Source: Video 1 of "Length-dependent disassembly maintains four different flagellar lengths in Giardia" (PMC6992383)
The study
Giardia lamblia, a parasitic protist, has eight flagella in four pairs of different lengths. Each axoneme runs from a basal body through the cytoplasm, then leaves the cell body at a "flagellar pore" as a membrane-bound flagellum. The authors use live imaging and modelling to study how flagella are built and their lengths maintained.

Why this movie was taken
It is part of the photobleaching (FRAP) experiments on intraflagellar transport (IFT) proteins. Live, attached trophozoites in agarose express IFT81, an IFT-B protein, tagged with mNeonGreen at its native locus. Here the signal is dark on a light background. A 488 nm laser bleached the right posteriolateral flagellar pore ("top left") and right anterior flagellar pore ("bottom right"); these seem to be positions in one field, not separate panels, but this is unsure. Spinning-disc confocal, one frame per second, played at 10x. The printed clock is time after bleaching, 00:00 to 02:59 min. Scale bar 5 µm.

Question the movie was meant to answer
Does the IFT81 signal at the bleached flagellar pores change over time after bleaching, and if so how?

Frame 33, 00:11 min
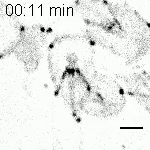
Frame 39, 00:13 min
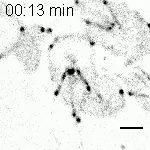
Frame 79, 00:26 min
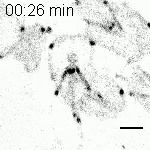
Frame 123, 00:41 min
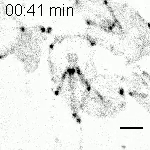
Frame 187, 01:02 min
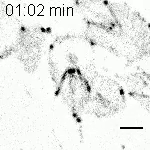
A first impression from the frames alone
IFT81 redistributes along the axoneme with little net input from elsewhere. Seen: the gap rises from about a tenth to nearly half of its starting signal by 01:45, while the flanking stretches dim relative to the partner and the summed signal along the axoneme changes little, as recorded in the notes. Inference: IFT81 may stay on this axoneme and move along it by diffusion or repeated binding and release, with slow exchange with the cytoplasm. This would make the cytoplasmic axoneme a semi-closed store, unlike a track carrying fast trains. A slight tilt, noise and display clipping limit confidence.

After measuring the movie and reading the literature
Bleached flagellar gap refills; source remains unsettled
In one Giardia cell, a bleached spot on the inner part of a flagellum regains nearly half its transport-protein signal in about 100 seconds, but the neighbouring stretches do not dim at the matching time, so the movie cannot tell whether the protein comes from along the flagellum, as the paper proposes, or from the surrounding cytoplasm.

What went against the claim comes first. If neighbouring stretches feed the gap, they should dim while it refills. They do not: from 6-31 s to 61-91 s the gap rises 1.54-fold, while the distal and proximal flanks, relative to the unbleached partner, stand at 1.04 and 1.17. The distal stub drops below the partner only after 120 s, when refilling has stopped. Starting from the first five exposures does give early flank dimming (0.87 at 31-61 s), but the partner was itself low then, and a 1-16 s baseline removes it. Unbleached stretches of the partner vary almost as much as the distal stub (0.76-1.05). Bleach length, raw data and many cells cannot be tested here.

What is seen, in one axoneme of one cell: a spot on the left posteriolateral cytoplasmic axoneme falls to 3% and returns to about 43% of its pre-bleach signal by 91-120 s. The summed shaft signal stays flat to about 10%, though it may gain up to a quarter or a third of the bleached amount for a time. The gap's minimum moves 0.25 µm distally, which slightly qualifies the authors' remark that the region did not change position.

What is untested is the source of the recovered protein. Fitted over the whole movie at the partner's loss rate, diffusion along the axoneme beats cytoplasmic exchange. Fitted to the refilling phase alone, the winner depends on which resting profile is assumed, and a mixture is as good or better in all six settings. The fitting itself can tell the two apart on synthetic data (20 of 20 correct), so the limit is the single pre-bleach image and the imperfect models, which miss the data well beyond noise. I hold a mixture at about 55%, diffusion with little net input at about 20%, exchange alone at about 20%.

The other bleached posteriolateral axoneme, in the Video 2 file, gives no clear repeat: 0.74 against 0.81 in its partner, with overlapping intervals. The two files seem exchanged relative to their captions.

The central idea is already printed. Fig. 3B shows this cell, Fig. 3D-F fits 32 axonemes with 1D diffusion and draws it, and the text calls recovery bidirectional. The nearest outside result that I opened is the semi-open IFT-B pool of Chlamydomonas. What would be new, a semi-closed axonemal store, is not shown: I give it 18%. The authors' FRAP data could test it.

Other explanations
1. Axial diffusion with little net input (the first reader's claim, semi-closed): about 20%. For: over all 180 s with 2.4 %/min loss, diffusion beats exchange (rms 11.0-11.4 against 12.2-14.1) and predicts late distal values of 51-60 (seen 50) where exchange gives 67-73; the recovery phase with the pre-bleach profile favours it at 1.2 and 2.4 %/min loss (10.7-10.8 against 12.1-12.5). Against: flanks do not dim relative to the partner between 6-31 and 61-91 s; the distal drop comes after refilling stalls; with the interpolated profile exchange equals or beats diffusion (10.1-10.9 against 10.8-11.0). Open and closed ends fit alike.
2. Exchange with the cytoplasm only, with imaging loss: about 20%. For: the interpolated-profile fits, and steady flanks during refilling. Against: overpredicts the late distal stub by 13-23 units, and the moving minimum.
3. Late distal dimming is focus or tilt: likely for that part (about 50%). For: it comes late, when pore and shaft of the bleached side also fall; references lose 1 to 9 %/min. Against: steady ridge width.
4. Fast trains on the shaft: under 5%; no streaks at one frame per second, which would miss fast trains; the authors saw no puncta there.
5. Clipping: small on the shaft.

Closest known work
PMC6992383 (opened): nearest; same cell and same reading as diffusion along the cytoplasmic axoneme, n = 32. Left as new: only an unproven flank and total budget.
PMC5451262 (opened): FRAP of the Chlamydomonas basal-body IFT pool, IFT-B 'semi-open'; it recounts a closed system proposed in Trypanosoma (Buisson et al. 2013, not read by me). Same idea of limited exchange with the cell body; differs in being a basal-body pool, not a several-micron cytoplasmic axoneme.
PMC11970479 (opened in part): C. elegans IFT-B reaches the ciliary base by directed transport, then joins a diffusive pool; different structure and route.
PMC3850895 (not opened, abstract only): cytoplasmic IFT localisation and axonemal IFT dynamics.

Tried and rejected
My own first reading, that distal dimming (late/early 0.74 against 0.94) shows the flank feeding the gap, was withdrawn: by 61-121 s, when most refilling was done, the distal stub was at 0.88 (0.82-0.95) and the partner's matching stretch at 0.90 (0.87-0.92), and the timing test agrees. The 'weak repeat' in the Video 2 file was withdrawn (overlapping intervals). Free-loss fits do not separate the models. ROI kinetics do not either (exponential sse 8333, strip-type 8745); the strip-type fit gives D about 0.025 µm²/s for an assumed 1.4 µm width, near the paper's value and some six times my profile-fit D, a mismatch I cannot explain. Pore and basal body were avoided in the main sum because of clipping.

